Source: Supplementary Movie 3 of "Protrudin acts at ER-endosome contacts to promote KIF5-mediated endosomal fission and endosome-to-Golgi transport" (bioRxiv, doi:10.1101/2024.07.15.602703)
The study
The authors use CRISPR interference (CRISPRi) to lower protrudin, a membrane protein of the endoplasmic reticulum, in cultured human cells, and test what it does in endosomal sorting. Cargo leaves early endosomes in tubules, which form from the endosome body, elongate and may break off (fission) or collapse back.

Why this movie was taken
It is one of three live recordings used to follow tubule dynamics. The cells are MRC5 human fibroblasts, chosen because they are flat, stably expressing GFP-SNX1 (green) at low to medium level. SNX1 is a sorting nexin that marks endosomal tubules of the endosome-to-Golgi route. Here protrudin is depleted with guide RNA SG5i; Movie 1 is the scrambled-guide control and Movie 2 a second protrudin guide. Single panel, widefield, deconvolved, 37°C. Acquired at 2 frames per second (0.5 s apart) for about 85-90 s per recording, rendered at 30 frames per second; this file has 142 frames. No clock or scale bar is seen in the frames checked.

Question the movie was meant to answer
How do SNX1-positive tubules behave over time in cells with little protrudin, and how long does each one last?

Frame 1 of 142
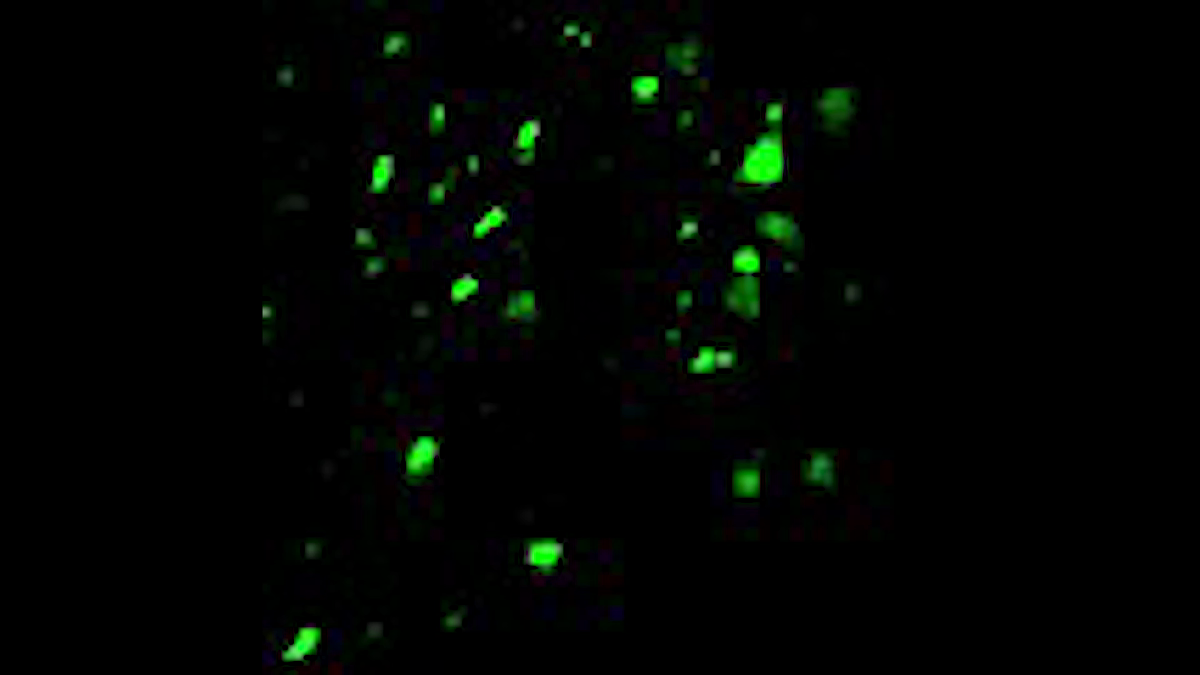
Early endosomes in this fibroblast are sorting internalised cargo, and GFP-SNX1 marks the parts of their membrane committed to the endosome-to-Golgi route. From other work, SNX1 binds phosphoinositides through its PX domain and, dimerised with SNX5 or SNX6, uses its BAR domains to bend membrane into narrow tubules. Motors on microtubules help pull these out, and actin and ER contacts help cut them, with the ER-associated microtubule-severing enzyme spastin promoting fission. Protrudin sits in the ER, binds spastin, VAP proteins and kinesin-1, and supports ER-endosome contacts, so its loss could plausibly delay fission and make tubules last longer. The test is how long each tubule persists before it breaks off or collapses.

At the start, SNX1 is concentrated on scattered, separate endosomes of very unequal brightness, probably reflecting differences in endosome size, SNX1 load and focus. Several are short and elongated, as expected if a stubby tubule extends from the body, though two touching endosomes would look similar. The largest body has a small SNX1 spot just beyond its tapered end: a tubule tip, a released carrier or merely a neighbour. No long tubule is evident, but fine, dim ones could be lost to the coarse compression. Protrudin itself is unlabelled, so its depletion is taken from the study, and only the following frames can reveal lifetimes.

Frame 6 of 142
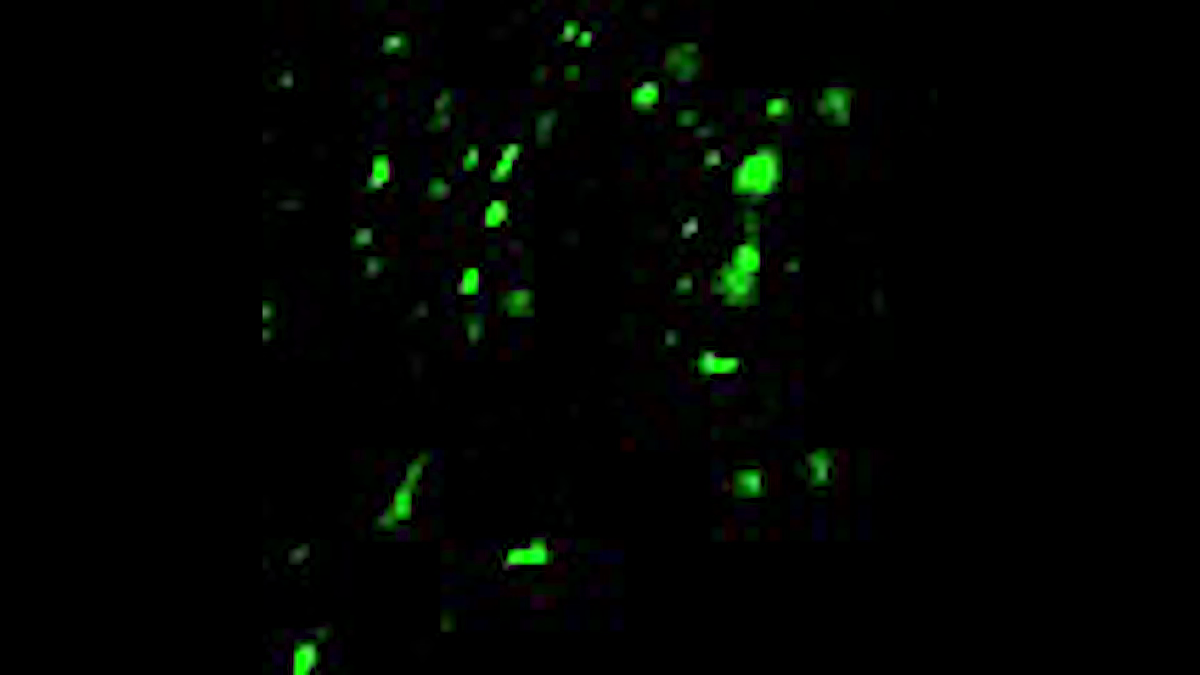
The endosomes are actively remodelling, and within about 2.5 s SNX1-coated membrane is being drawn into tubules. The clearest case is a compact endosome in the lower left of the group: it first lengthens gradually, then in the last half-second stretches into a thin tapering tubule as its body shifts the opposite way. Opposing pulls, perhaps motors on the tubule and on the body, would explain this, though neither is labelled.

Another endosome gives a candidate fission: a faint fragment lies beside it, a thin strand joins the two a half-second later, then a gap separates them. Because the fragment looked separate beforehand, a passing carrier or a dim, continuous tubule is equally possible.

The small spot beyond the largest endosome stays put as the body draws away without a visible bridge, making a tubule tip less likely. Neighbouring endosomes nearby now touch or overlap, which does not show fusion. These few seconds cannot yet reveal whether low protrudin prolongs tubules.

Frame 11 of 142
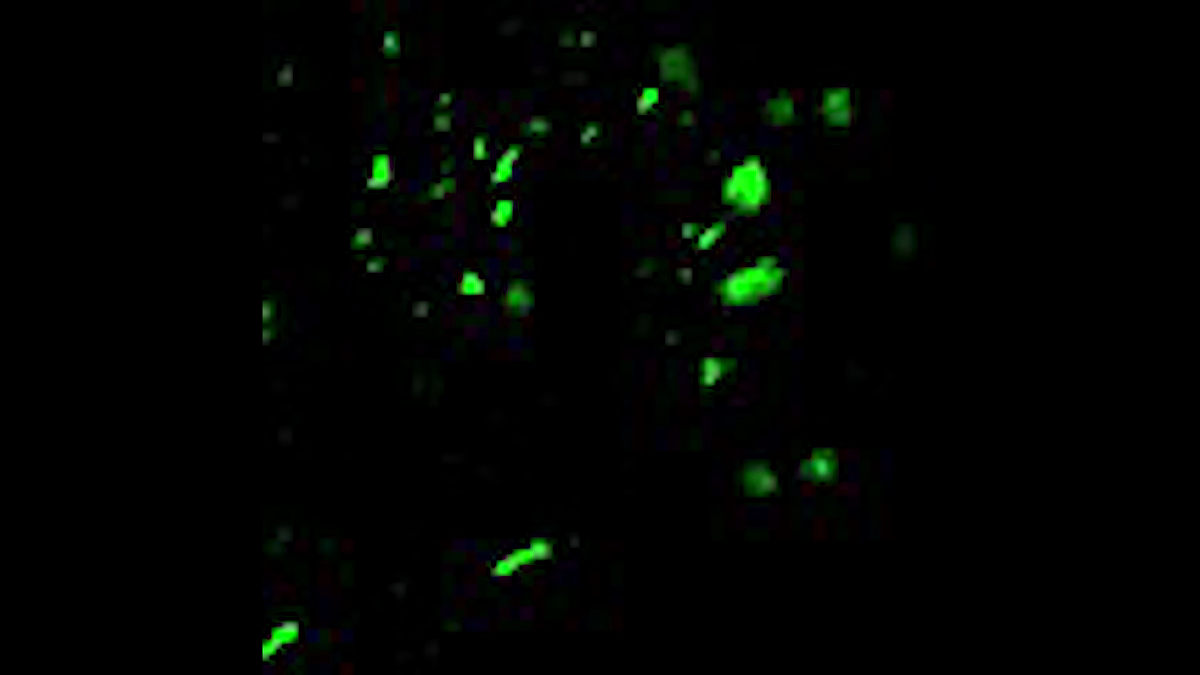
The interval shows two fates for SNX1 membrane, retraction and probable release. The endosome that had stretched a thin tubule ran rapidly toward the lower left for about 1.5 s, then nearly stopped. Its trailing tubule shortened within the first half-second and left no visible fragment, so collapse fits better than fission. That tail may have been membrane dragged behind a motor-driven body, rather than a tubule pulled out from its tip as I suggested. After stopping, the endosome lengthened again.

The largest endosome gives a better fission candidate. A strand briefly bridged it to the endosome below, then hung from the largest one, extended, and within about a second became a separate, elongated SNX1 piece moving away. A faint remaining connection, or a passing carrier, cannot be excluded.

A third endosome, near the bottom, lengthened gradually and is still intact. If protrudin loss slows fission, as spastin's role suggests, it is not absolute; this third tubule's lifetime is the one to follow.

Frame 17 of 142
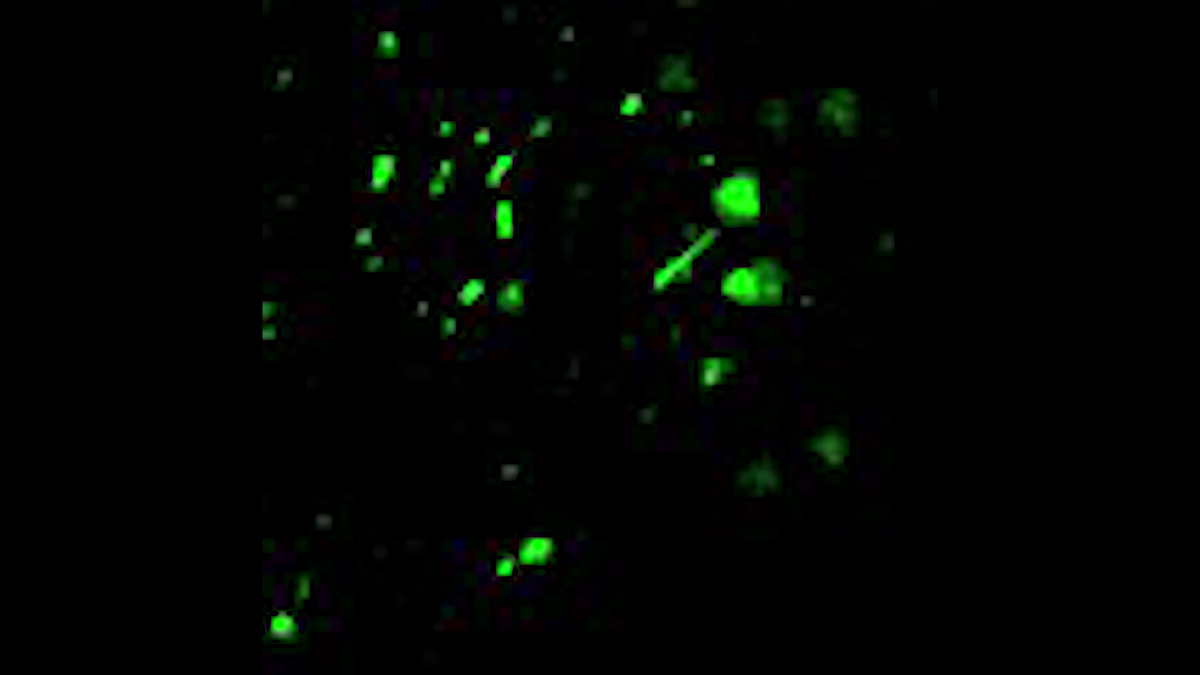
The endosomes now show tubule extension and probable fission side by side. Near the bottom, the endosome I was following keeps its tubule for at least 3 s: its SNX1 gathers into a rounder body, the tubule thins into a tail, and in the last half-second a gap leaves a small fragment beside the body. That fits scission at a narrowed neck, though one frame cannot exclude a thread too thin to detect.

Beside the largest endosome, the elongated SNX1 piece more than doubles in length over 3 s, mainly by its far end advancing while its near end stays close to the body. That weakens my earlier reading of release: it may still be tethered by a faint neck, its tip probably pulled along a microtubule. A carrier stretching by itself remains possible.

The lower-left endosome rounds up within about a second, then a faint strand appears beside it. Low protrudin evidently does not abolish probable fission, but without the control no delay can be judged.

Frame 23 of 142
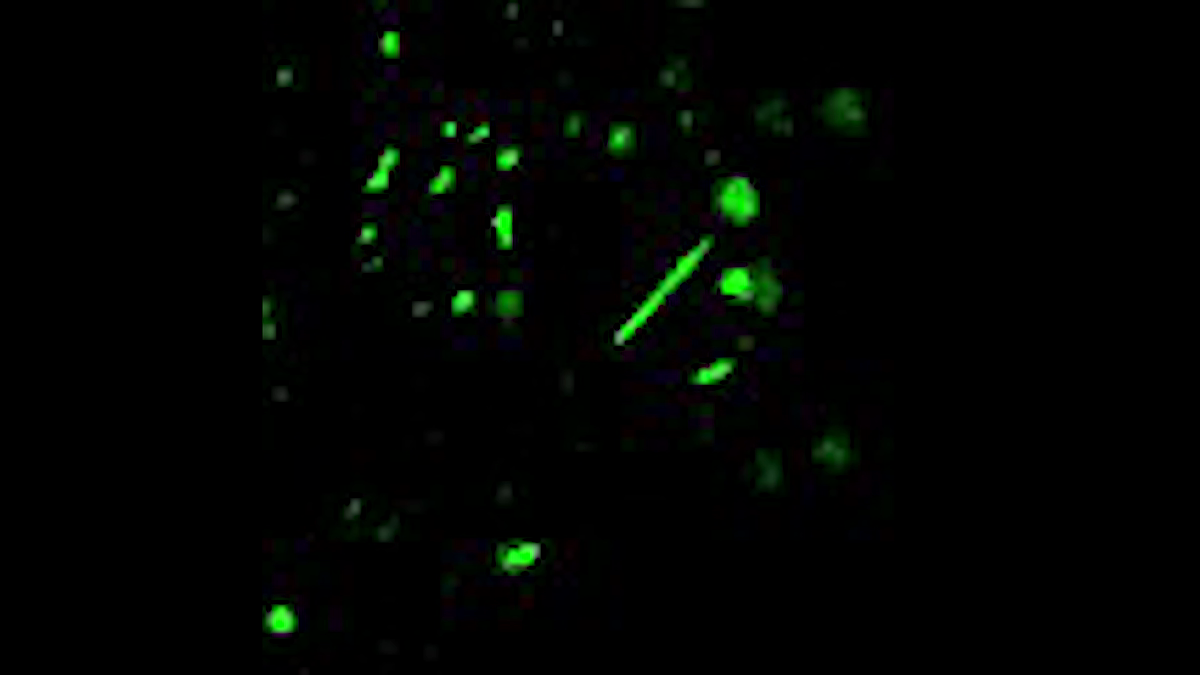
The largest endosome's neighbouring SNX1 tubule is still growing, about 1.6-fold longer over 3 s and at least 6 s old. Its outer tip advances steadily along a straight path, as kinesin or dynein pulling along a microtubule would produce. SNX1 stays bright along its length, so fresh coat and membrane probably keep entering instead of a fixed piece being stretched thin. The near end stays beside the endosome, with a faint link at times, supporting a persistent tether. By the end a small gap is more evident, so scission may be near or already done.

Near the bottom, the fragment I called probable scission dims, and the body then elongates toward it. Either it was rejoined through an uncut neck, or it left as the faint streak briefly seen farther out, so that fission is now uncertain. The lower-left endosome's strand shortens into its body within about 1 to 1.5 s, a collapse. Long and short lifetimes coexist here, so protrudin's effect needs many tubules and the control.

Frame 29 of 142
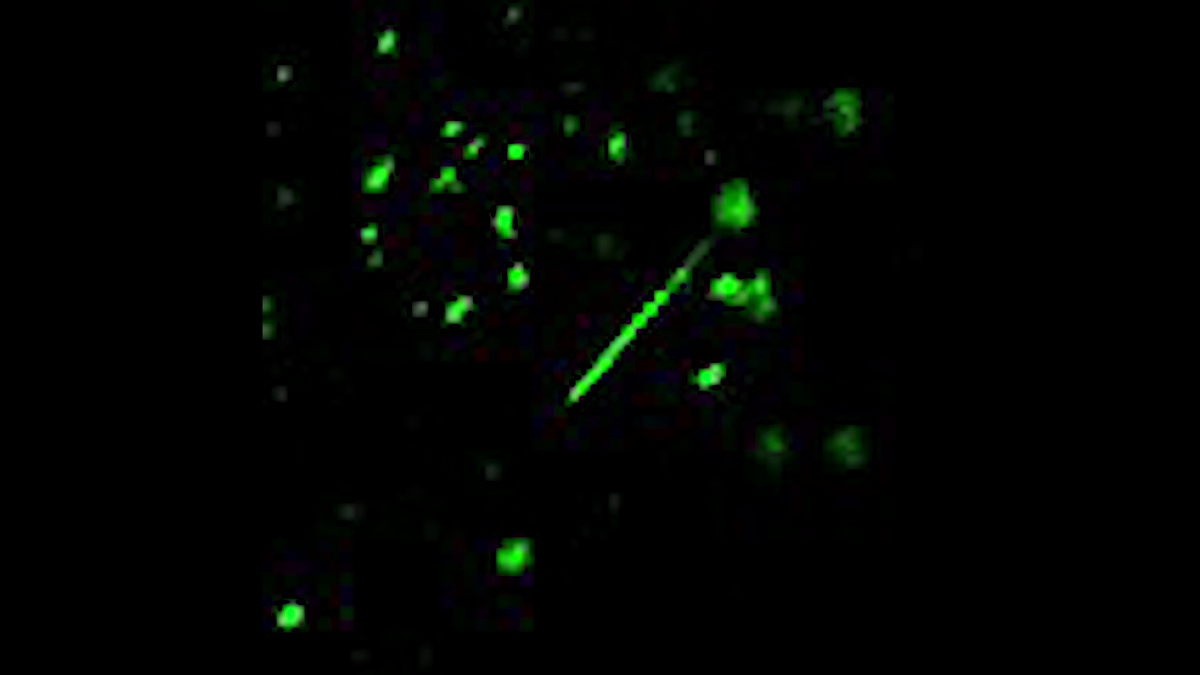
The largest endosome is still feeding out, or being pulled into, the same tubule, now at least 9 s old and about 1.6-fold longer than 3 s ago. Its tip advances steadily along the same straight path, then slows over the last second, perhaps as motor pull meets rising membrane tension or drag. Its near end stays beside the body, but a dim segment develops there while the brighter SNX1 stretch shifts outward. The neck is probably narrowing or its coat thinning; defocus could contribute. This corrects my last note: SNX1 entry is not clearly keeping pace with elongation, and the persistent faint neck argues against completed scission. The slight beading at the end may be pixelation, so it is not good evidence of pearling.

Near the bottom, the endosome reabsorbs its extension and rounds up. Another endosome extends a stub for about 2 s, then shortens without a clear released carrier. A long-lived tubule fits delayed fission after protrudin loss, but one example cannot establish it.

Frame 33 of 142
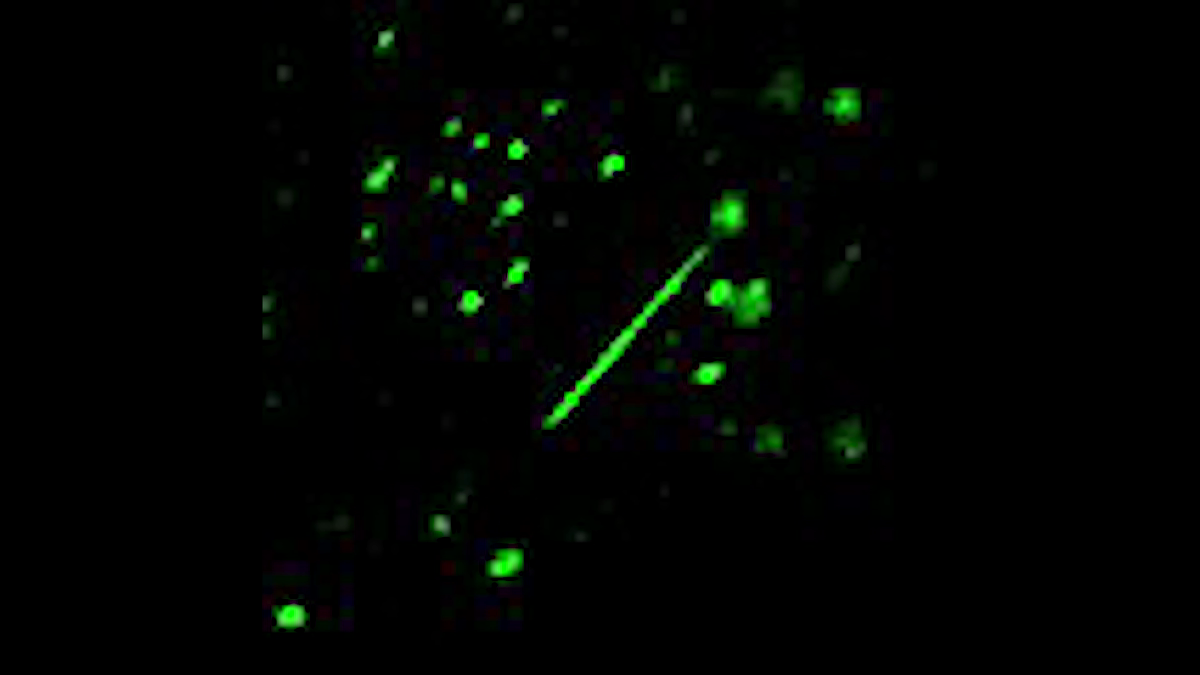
The long tubule is still extending, at about two-thirds of its earlier pace, while SNX1 returns to its thin proximal part. Over 2 s it gains about a sixth in length, its tip advancing along the same track. The dim segment beside the largest endosome brightens step by step until coat reaches nearly to the body, so my reading of a narrowing neck now looks less likely. SNX1 is probably assembling on membrane that was pulled out faster than it could be coated, although a return to focus is possible. The endosome body becomes more compact, as if supplying membrane to the tubule. At least 11 s old, the tubule shows no clear scission, though the dim junction hides whether membrane is continuous.

Elsewhere, an endosome in the upper-left group extends a stub that shrinks to a faint remnant within about 1.5 s, by retraction or release. Near it, a lobed structure resolves into two spots, either fission or neighbours parting.

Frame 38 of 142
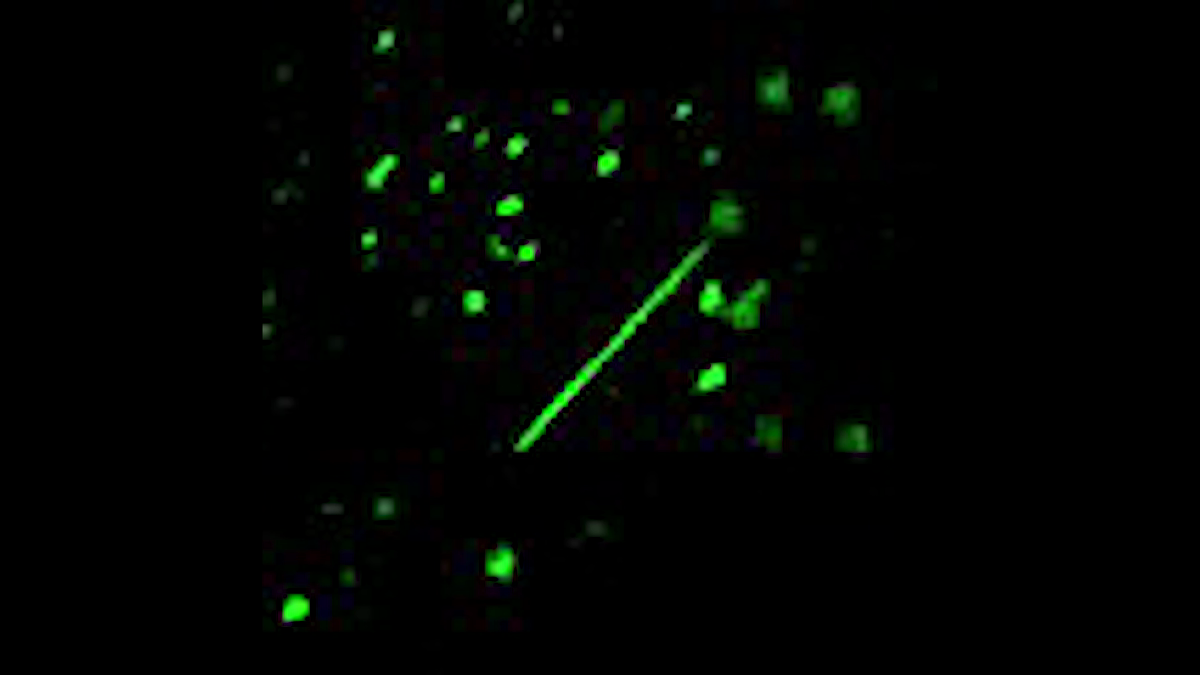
The largest endosome is still lengthening its SNX1 tubule, now at least 13.5 s old, by about another sixth over 2.5 s. After almost no advance in the first half-second, the tip resumes steady progress along the same straight path while the near end stays put, as expected if a motor keeps pulling against an anchored neck. The body dims progressively as the tubule stays coated and grows, consistent with SNX1 and membrane moving out of it, although defocus could also dim it. The junction remains faint, but no widening gap appears. Continued growth without clear scission fits impaired fission after protrudin loss, yet remains one example.

Beside the tubule, a faint SNX1 carrier approaches a neighbouring endosome, abuts it for about a second, then is no longer distinct: docking and possible fusion, or overlap. That endosome then extends a stub on another side. In the upper-left group, one small endosome briefly appears as a streak as it runs toward another, which also shifts; they end adjacent but distinct, indicating transport rather than fusion.

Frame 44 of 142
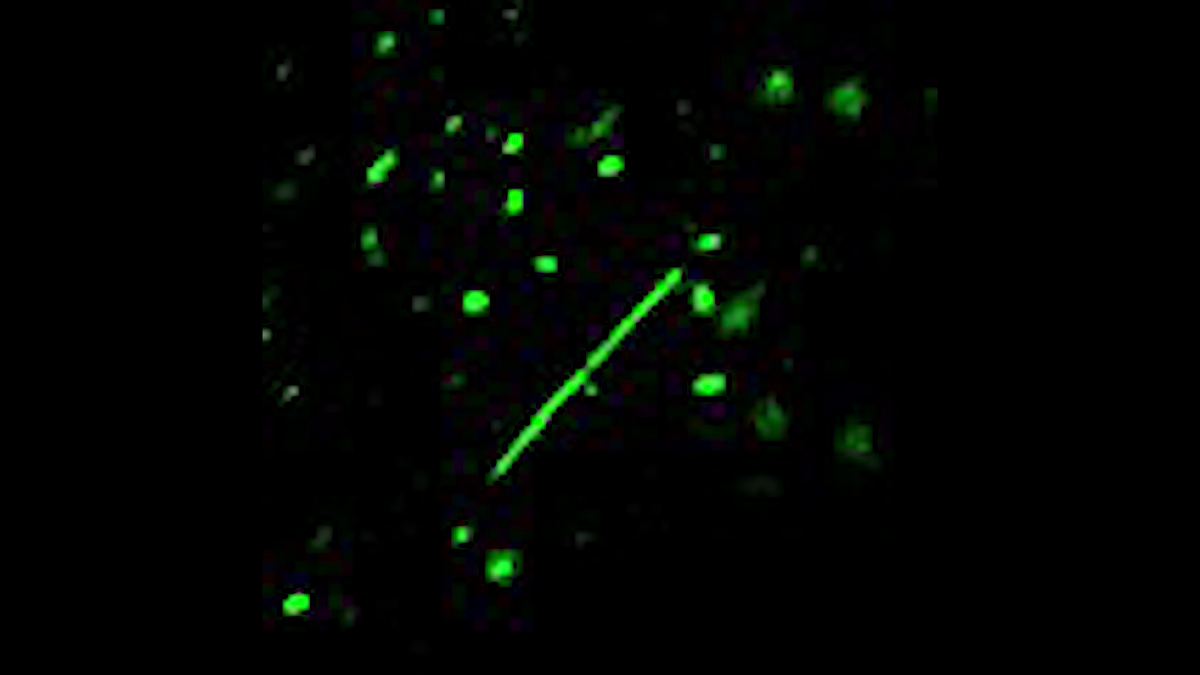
The largest endosome's tubule has changed from growing to travelling, which makes scission more likely. Its length stays nearly constant over 3 s while both ends shift along the same track, so the near end is no longer anchored. The tip barely advances in the first second or so, then speeds up, as if a motor were hauling the whole tubule. From about midway, a gap clear of SNX1 opens behind it. The body does not recoil, however. It follows the tubule and turns compact and bright, so an uncoated tether may persist, although independent transport and a return to focus could explain this too. If this is scission, the tubule lasted roughly 15 s; otherwise it is now at least 16.5 s old.

In the upper-left group, the two adjacent endosomes merge into one elongated outline, then a small spot appears beside it and disappears within a second. Fusion followed by carrier release, or simple overlap, would look alike, so my earlier exclusion of fusion was too firm. Near the bottom, a carrier reaches the endosome and stays beside it for 1 s, still distinct.

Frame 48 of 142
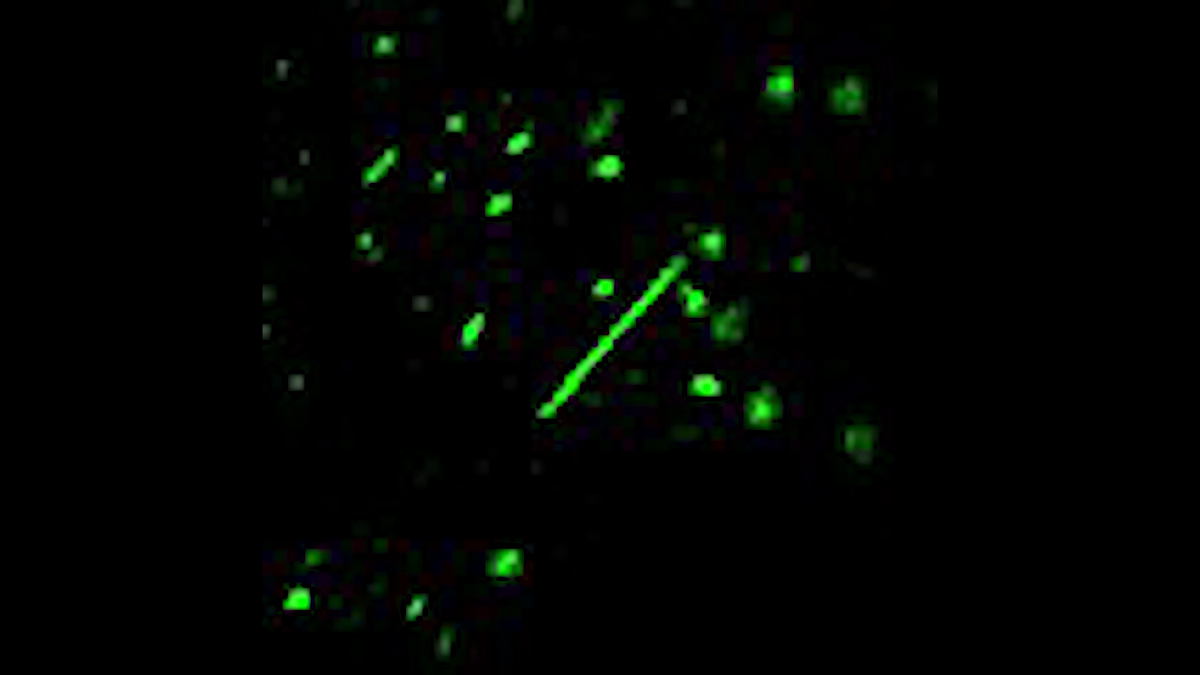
The long SNX1 tubule loses about a quarter of its length at one end within a single half-second, after holding nearly steady for the first second. At the end nearer the bottom endosome, a short SNX1 branch hangs off the tip for one half-second, as if a carrier were leaving or touching it. The tip then thins and shows a small thickening along its shaft. It next draws in abruptly, leaving one faint SNX1 spot close to where that thickening was, and the spot is gone by the next frame. The opposite end barely moves. Fission through the shaft, with a small carrier released, would explain this, as would fast recoil after a pull was lost, or SNX1 shedding from intact membrane. In the same cell type, loss of spastin makes more tubules break away from their base or collapse [PMC5412567], so either ending would fit impaired basal fission. The remaining tubule stays straight and evenly coated, at least 18.5 s old, so this is partial loss rather than collapse.

A small endosome nearby runs toward the tubule, lengthens during its fastest step and becomes compact again as it slows, as motor transport would predict. Beside the bottom endosome, the small SNX1 structure stretches, and then two pieces are seen farther out: fission or a second carrier arriving.

